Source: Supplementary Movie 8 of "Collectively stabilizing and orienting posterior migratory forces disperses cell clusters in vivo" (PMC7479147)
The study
The authors use two-photon live imaging of Drosophila embryos to ask how primordial germ cells (PGCs), which start as a tight cluster enclosed by the endoderm, come to separate from one another, and what actomyosin contractility does in this.

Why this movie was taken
To follow myosin II in individual cells of a wild-type cluster with better resolution than the authors' earlier cluster-wide films. It shows a single Z plane of a living embryo during the period of cluster dispersal. Left panel (grey): lifeact-tdTomato, an F-actin marker expressed in PGCs from the nanos promoter. Right panel (pseudocolour, dark to bright with rising intensity): myosin II regulatory light chain tagged with 3xGFP, under its native promoter. The cyan line in both panels is not explained in the caption; it probably marks the cluster boundary. Frames are 30 s apart, with the printed clock running from 0.0 to 17.5 min. No scale bar is shown.

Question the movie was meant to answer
Where is myosin II in individual PGCs of the cluster, and how does its distribution behave over time?

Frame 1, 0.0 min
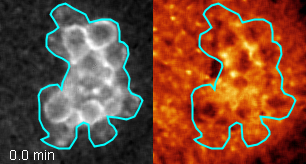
Primordial germ cells (PGCs) reach the embryo's interior as a tight cluster inside the endodermal pocket, then must release one another and migrate out through the endoderm. Earlier work showed that the GPCR Tre1 promotes this release, with PGCs polarizing radially and drawing Rho1 and E-cadherin into tails that face the cluster centre. Myosin II pulling on cortical actin could contract those tails and break the remaining contacts, so this movie asks where each cell keeps its motor and how steadily it stays there. Lifeact reports PGC actin alone, whereas the native-promoter myosin reporter is also expressed by the surrounding endoderm, so signal at the cluster's rim cannot be assigned to PGCs with certainty.

The PGCs are still grouped, but individual cells bulge outward and give the cluster a lobed outline, consistent with loosening contacts. Several are rounded, with a continuous actin cortex around a dim interior. Myosin is already uneven: patches and short streaks are richest in the cluster's interior, while many outward-facing edges are weak. One upper cell tapers inward, and a myosin patch lies near its narrow end, suggesting rear enrichment. A single plane with overlapping neighbours cannot yet establish which cell owns each patch, or whether it persists.

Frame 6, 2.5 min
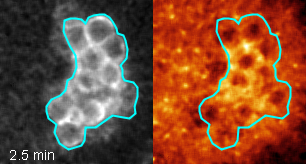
The PGCs keep myosin II concentrated on their inward-facing sides, but the individual accumulations are short-lived. Beneath the upper cells, where their inner ends meet deeper neighbours, myosin brightens, changes shape and shifts from one frame to the next through 2.0 min, then narrows to a compact focus by 2.5 min. Beside the outlying cell on the lower right, a streak appears at its inward face at about 1.5 min, persists at 2.0 min and has largely faded by 2.5 min. Outer edges stay weak throughout.

This suggests a stable rear bias in which contractile myosin keeps turning over, rather than a fixed cable. Local Rho1 activation could assemble it on site. Rearward cortical flow, which carries myosin toward the rear of migrating Drosophila PGCs (PMC9473612), could also deliver it, and 30 s sampling cannot separate the two. Lifeact stays strong along contacts where myosin is patchy, so actin abundance alone does not set motor position. No cell visibly detaches. The early loss of peripheral lobes is probably cells leaving the focal plane, since faint lifeact signal remains outside the outline, so it should not be read as compaction or dispersal.

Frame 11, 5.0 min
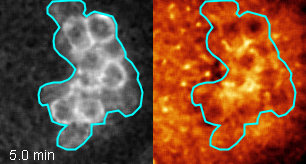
The PGCs keep their myosin II bias toward the cluster's interior, while the contractile structures there are remodelled on two timescales. Where the upper cells' inner ends meet deeper neighbours, a compact focus lasts through 4.0 min, then weakens and spreads into branched streaks by 5.0 min. This site therefore stays myosin-rich for minutes even though its form changes within 30 to 60 s, refining the earlier picture of brief accumulations. Deeper in, broad myosin signal strengthens by 3.5 to 4.0 min, then holds its level while resolving into two patches by 5.0 min, probably actomyosin gathering in several apposed rears.

F-actin again fails to predict the motor. One cell on the right flank concentrates lifeact at its outward cortex at 4.0 to 4.5 min, where myosin stays weak, then regains a more even ring. The bottom cell's actin-rich contact likewise lacks matching myosin and dims by 5.0 min, yet the cell remains attached. Dim peripheral cells reappear, supporting focal drift over dispersal.

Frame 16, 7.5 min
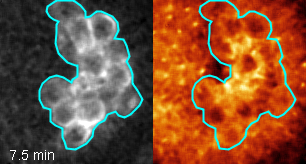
The PGCs keep myosin II in the cluster's interior, where the separate patches now join into an irregular collar around one central cell. The streaks at the upper cells' inner ends blur into a broader patch by 6.0 min, while the deeper patches merge and reorganize. By 7.0 min myosin nearly encircles the central cell's dim interior, and it still does at 7.5 min. The rears of surrounding PGCs probably converge here, though the central cell's own cortex may contribute because it is bordered by neighbours on most sides. The collar is therefore not proof of one shared cable.

The bottom cell rebuilds strong lifeact along its inward contact from 6.5 to 7.5 min without matching myosin. This weakens any claim that every inward face is myosin-rich at every moment. The contact may be adhesive and quiescent, or an early tail that has gathered actin before much motor; which neighbour contributes the actin cannot be told here. The right-flank cell again forms an outward actin crescent at 6.0 to 6.5 min, with little myosin there. No cell clearly separates.

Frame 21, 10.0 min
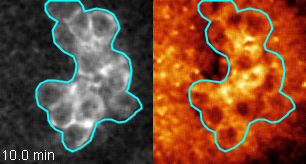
The PGCs keep myosin II pooled in the cluster's interior, but the collar does not last. Myosin surrounds much of the central cell through 8.5 min, when lifeact shows that cell as a clear ring. The collar then loosens, and by 10.0 min it has resolved into one pool at the upper cells' inner ends and another among the deeper contacts, with a weaker gap on the central cell's right side. A narrow myosin-poor slit also appears inside the upper pool at 10.0 min. Local actomyosin arrays that gather and disperse independently fit this better than one shared cable, although the central cell's actin ring also blurs, so a focal shift may contribute. A lifeact bar now coincides with a myosin streak at that cell's lower right, facing the right-flank cell, probably a contractile contact.

The upper right cell holds an outward actin crescent through 9.5 min where myosin stays low, consistent with front-rear polarity. The bottom cell's inward actin shrinks to a focus by 10.0 min without matching myosin. The lower right cell rounds up and narrows its link to the cluster at 9.5 min, but is broadly joined again at 10.0 min, so it has not detached.

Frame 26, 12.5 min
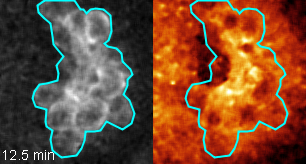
The PGCs keep myosin II on their inward sides, and the two interior pools merge. They are still distinct at 10.5 to 11.0 min, but from 11.5 min they join into an irregular band running from the upper cells' inner ends to the lower left contacts. The central cell's dim interior and actin ring disappear as this happens, so focal drift may have brought neighbouring rears into view as much as new motor gathered. The myosin-poor slit beneath the upper cells persists throughout, with a matching dim spot in lifeact at 10.5 min, so it is not a one-frame flicker.

The right-flank cell gives the clearest polarity: its outward actin crescent at 11.0 to 11.5 min lacks matching myosin, while by 12.5 min myosin and a lifeact focus coincide at its inward face. This is near the contact that was bright at 10.0 min and dimmed at 10.5 to 11.5 min, so the motor seems to return there. An actin-supported front cortex and a contractile rear would fit, probably with Rho1 active at the rear. Nothing here shows a protrusion.

A rounded, myosin-poor profile appears in the left concavity from 11.5 min, with a thin actin edge by 12.0 min. It is probably a PGC entering the plane, though local bulging is possible. The bottom cell necks at 11.0 min, then broadens again without separating.

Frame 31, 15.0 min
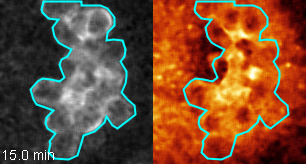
The PGCs break the merged interior band of myosin II into distinct accumulations again, while keeping the motor on inward faces. The band is continuous at 13.0 to 13.5 min. From 14.0 min it divides into a streak at the upper cells' inner ends, a central patch, a compact focus at the right-flank cell's inward side and a broad lower left pool.

That right-flank focus has brightened by 13.0 min and holds its size and strength through 15.0 min, although lifeact there changes from a spot to a broader patch. Rear myosin can therefore remain local for at least 2.5 min, probably through continued recruitment by active Rho1 or rearward flow that ends there. The upper streak becomes branched by 15.0 min, close to bright lifeact, probably marking converging contractile rears.

The earlier slit beneath the upper cells widens several-fold between 12.5 and 15.0 min and is now dim in lifeact too. A cell body entering the plane explains this growth better than a contact parting, and it would itself help to divide the band.

By contrast, the lower right cell forms a strong actin arc at its inward contact at 14.0 min without comparable myosin. It bulges outward between deeper clefts by 15.0 min but stays attached.

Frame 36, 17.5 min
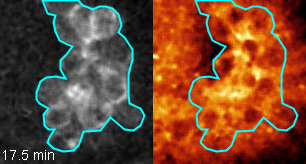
The PGCs end the movie still joined, with myosin II concentrated along an interior axis where their inner ends meet. The right-flank focus weakens at 15.5 min, stays low and fragmented through 16.5 min, then re-forms by 17.0 min beside a lifeact bar at that cell's inner end. Rebuilding near the same site suggests a lasting polarity cue, probably active Rho1, that assembles motor there or draws cortical flow toward it. The upper patch persists, and the lower left pool draws into a transverse band by 17.0 to 17.5 min.

Beneath the upper cells, the enlarged myosin-poor area now looks like a cell interior: an actin-bordered profile fills it by 17.0 min, so no contact need have opened there. Beside it, lifeact narrows into a stalk leading inward from the upper cells along the myosin axis, possibly converging rears or tails.

The bottom cell holds an outer-tip actin focus from 16.5 min where myosin is low. It could be front cortex, but a protrusion is not shown, and Drosophila PGCs are thought to move by cortical flow rather than by a protrusive front (PMC9473612). Lifeact has dimmed across the cluster since the start while myosin has not, probably partly through bleaching, so weak late actin should not be read as disassembly. Sustained rear bias is visible here, but its role in separation is not tested.

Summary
The PGCs keep non-muscle myosin II on the sides that face the cluster's interior while continually rebuilding the contractile structures there. At 0.0 min, myosin patches already lie among the inner contacts and most outer edges are weak. A focus at the upper cells' inner ends lasts to 4.0 min, then becomes branched streaks by 5.0 min. An irregular collar borders a central cell from about 7.0 to 8.5 min, resolves into two pools by 10.0 min, becomes a continuous band by 12.5 min, and divides again from 14.0 min. By 17.5 min, myosin follows an interior axis. The right-flank cell builds outward actin crescents without matching myosin. Its inward contact is myosin-rich at 10.0 min, dims, is strong again from 12.5 to 15.0 min, weakens from 15.5 min and re-forms by 17.0 min. This fits radial polarity, with Tre1 and Rho1 probably fixing where myosin gathers. Local assembly and rearward cortical flow, which is known to carry myosin in migrating PGCs (PMC9473612), could both supply it. Such rears could pull on remaining contacts, but no cell clearly detaches. Cells drifting through the focal plane account for some apparent rearrangements.

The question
Myosin II is concentrated at the inward, rear sides of PGCs and weak on most outward edges. The bias lasts throughout the 17.5 min, although individual foci change within 30 to 60 s. The movie answers clearly for the cluster's general pattern, at 0.0, 5.0, 10.0, 12.5 and 17.5 min, but only partly for individual cells. The right-flank cell from 12.5 to 17.0 min is the best single-cell example: one focus holds for about 2.5 min, fades and returns near the same place. The authors' companion films give a control for the pattern. Before the endoderm loosens, a wild-type cluster also has a bright myosin centre and a weak rim, whereas a tre1 mutant cluster shows scattered myosin with almost no centre-to-rim difference. Elsewhere here apposed rears overlap, the endoderm also carries the reporter, and focus drifts. Rear contraction and its role in separation are not tested.

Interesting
First, lifeact and myosin often separate: the bottom cell's inward actin at 7.5 to 9.5 min and its outer-tip focus at 17.5 min lack matching myosin. PGCs may hold adhesive, tail or front cortical actin separately from contractile actin. A classic protrusive front is less likely, since active Rac and Cdc42 are not polarized in PGC clusters (PMC9473612). The mismatch is fairly certain, its meaning is not. Imaging Rho1 activity, a formin marker, E-cadherin and myosin together would test this.

Second, rear pools join at 12.5 min and divide by 17.5 min. Neighbours may coordinate contraction through shared contacts, or each rear may pulse alone. Part of the division is probably a cell body entering the plane: a myosin-poor slit beneath the upper cells at 10.0 min widens into an actin-bordered profile by 17.0 min. Confidence is low. Volumetric imaging at intervals of a few seconds with mosaic PGC-only myosin labelling would also show whether foci assemble in place or arrive by flow, and laser cuts at one rear would test coupling between neighbours.

Third, a zone poor in both reporters lies beside the left concavity. Outside the outline it is roughly four times larger at 10.0 min than at 0.0 min and then stays large. It may be an opening lumen or gap beside the endoderm. However, it nearly vanishes from 0.5 to 2.5 min, when the focal plane also seems to shift, so a change of plane is possible. A membrane marker and extracellular dye in Z stacks would show which.

